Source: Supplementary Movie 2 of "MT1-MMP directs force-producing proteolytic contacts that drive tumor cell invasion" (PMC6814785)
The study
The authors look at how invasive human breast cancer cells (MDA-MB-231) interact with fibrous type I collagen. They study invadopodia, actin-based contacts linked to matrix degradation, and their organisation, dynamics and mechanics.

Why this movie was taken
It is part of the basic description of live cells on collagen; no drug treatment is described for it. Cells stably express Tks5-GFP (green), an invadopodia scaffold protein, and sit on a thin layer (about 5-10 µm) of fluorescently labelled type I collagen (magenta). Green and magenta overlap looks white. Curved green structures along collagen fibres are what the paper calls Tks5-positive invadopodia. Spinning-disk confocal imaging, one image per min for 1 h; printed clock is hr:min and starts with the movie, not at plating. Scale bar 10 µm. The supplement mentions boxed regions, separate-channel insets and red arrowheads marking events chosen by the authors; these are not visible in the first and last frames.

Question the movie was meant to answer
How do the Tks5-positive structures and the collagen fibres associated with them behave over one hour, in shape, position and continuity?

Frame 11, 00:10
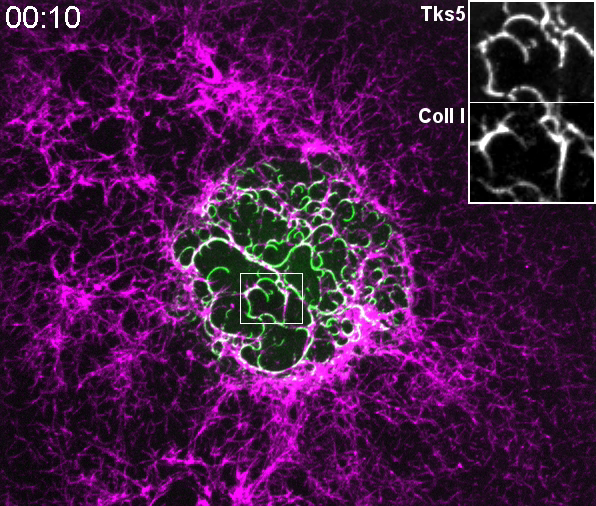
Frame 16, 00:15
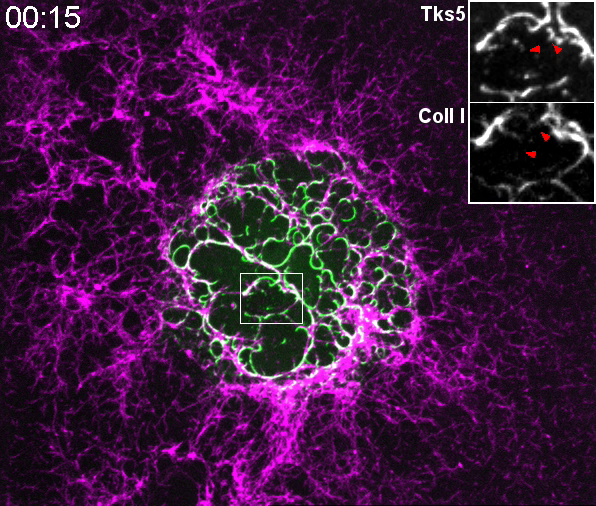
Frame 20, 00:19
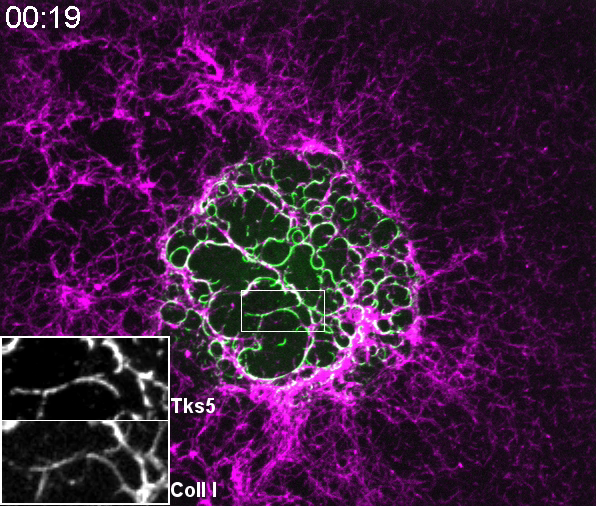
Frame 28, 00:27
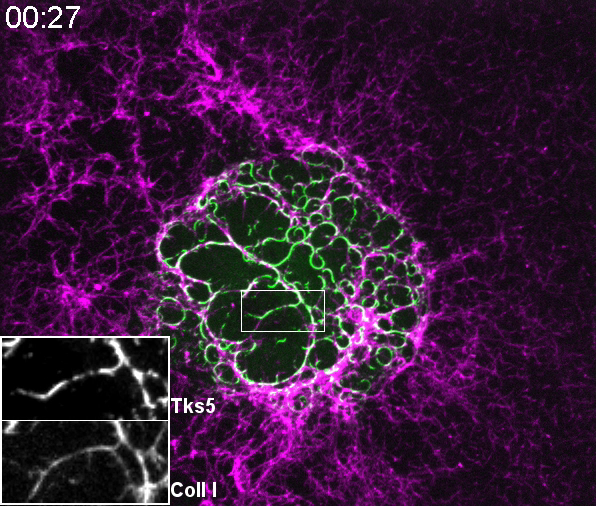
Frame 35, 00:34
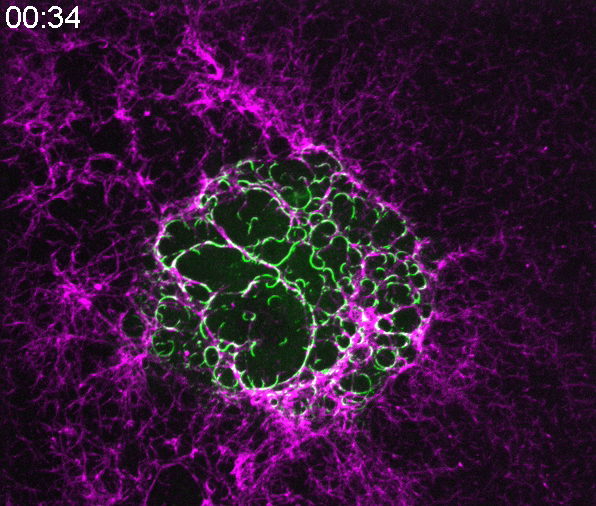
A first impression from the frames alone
Breaks follow one another: after one wall fails, the next fibre is loaded with Tks5, bends and fails. Frames: a wall is lost at 00:13-00:15, patchy Tks5 on the bordering lower fibre joins up by about 00:18-00:19, that fibre bows into the vacated space, and it breaks at 00:30-00:32. After the separate opening at 00:43-00:44, Tks5 also recoats the new rim by 00:49, without another break there by 01:00. Inference: load shed by a broken fibre, or new membrane contact with the exposed fibre, may recruit scaffold, giving a self-propagating load-and-break cycle. There are only two recoating examples in one cell, so coincidence is possible.

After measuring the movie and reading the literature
Neighbouring strands break in turn; reloading unproven
Under one cancer cell, one collagen wall gives way and the strand beside it shifts into the gap and snaps about 16 minutes later, but most of that strand already carried the scaffold protein Tks5 before the first break, so this one case does not show that a break makes the cell load the next strand.

The cell sits on a foam of collagen-walled clearings lined by Tks5. The first reader proposed that after one wall breaks, the next fibre is loaded with Tks5, bends and breaks, so that failure propagates. The tests this needs, many break pairs and long-followed laser cuts, are not available in this movie; what follows is one pair of breaks in one cell.

The order of events is real. Tks5 arcs detach between frames 13 and 16, and the strand below then moves into the space. Its shift over eight minutes exceeds all but 1.3% of 150 strands traced elsewhere, so a mechanical link to the first break is likely. The strand is lost between frames 31 and 33.

The loading step is mostly not there. Two of the strand's three thirds had as much Tks5 before the break as after recovery. The overall gain from frame 16 to 24 is matched by 15-25% of strands or boxes elsewhere. Tks5 and collagen both fade in the middle before the break, which looks like local erosion. Against my reading, the right third rises 62%, matched by only 6% of 300 thirds (15% of brightness-matched ones). A wall remnant fuses there, so I cannot separate fusion from recruitment.

At the second opening, the lower rim brightens as the arc inside it vanishes, consistent with transfer; the right rim rises slowly and the upper-right dims. After the one mock laser cut, remaining borders show no clear gain for about four minutes. The GM6001 cut is undecided: borders fall in absolute terms but less than a fading reference. Delayed recruitment is not excluded.

By eye, walls open in series in one ROCK-inhibitor cell, not clearly in Movie 1, and mostly persist under GM6001. The paper already reports rupture, recoil, Tks5 disassembly and 1.5 ruptures per cell per hour against 0.4 with GM6001. Its cut figures plot displacement and recoil, not neighbours.

I conclude: ordinary repeated rupture, with a plausible mechanical shift of a largely pre-coated neighbour. Direction of push, cause of the second break and any hastening are untested. The self-propagating load-and-break cycle is not supported. The nearest other paper I opened describes invadosome assembly on constricting, bent fibrils, without break-triggered recruitment in the passages read.

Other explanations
1. Load shed by the broken wall recruits Tks5, and this makes the next strand fail (first reader): about 10%. For: right third +62%, large shift. Against: prior coat on 2 of 3 thirds, common overall gain, fading where it breaks, and the mock laser cut, where over about 4 min Tks5 on the retained strand stays 25-36 and on the right rim goes 45 to 39, reference 91-102 (one cut, short, trace imperfect near the cut).
2. Newly exposed membrane-fibre contact recruits Tks5 locally, without a cycle: about 15%. For: right third, slow right-rim rise 76 to 108. Against: uneven around the rim; lower-rim gain fits arc transfer.
3. Focus, bleaching or display: about 5%. Cell-wide Tks5 90th percentile is steady, 137-149 over frames 13-35; collagen declines about 19%, too gradual for a one-minute loss. A strand lifting out of the single plane is not excluded.
GM6001 cut (fixed boxes): upper border 97 to 75, right border 75 to 54, top reference 63 to 41, so no absolute gain, but relative to the fading reference these borders hold or rise slightly; the right-stub box rises 9 to 20-42 as the stub swings into it. It does not decide the question.

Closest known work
Nearest: PMC6814785 (source, opened): rupture, recoil, frequency and protease dependence are the same. Left as new: one description of a neighbouring strand's shift and later break, without proof of cause.
PMC10709148 (opened): caveolae precede invadosomes on constricting fibrils, invadosomes sit on bent segments; a route to new Tks5 without a neighbouring break.
PMC7480108 (opened): Tks5/FGD1 invadopodia clear collagen; no serial breaks in passages read.
PMC8130409 (review, opened): pushing plus cleavage raises compliance; no serial breaks in passages read.
PMC2925882 (opened): strain slows MMP-8 cleavage, cell-free; a different enzyme.

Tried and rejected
Threshold segmentation of clearings: finds 15-16, 32-33 and 44-45 but flicker dominates, so no clustering test. Polar trace of the second rim: ran onto the annotation box; replaced by fixed sectors. Fixed lines on the mock cut: strand moved off; replaced by boundary trace. Cell-wide brightness rise as source of the Tks5 gain: level flat after frame 13, though it rose 115 to 142 over frames 5-13. GM6001 cut as a control: undecided, because the reference fades and the stub moves.

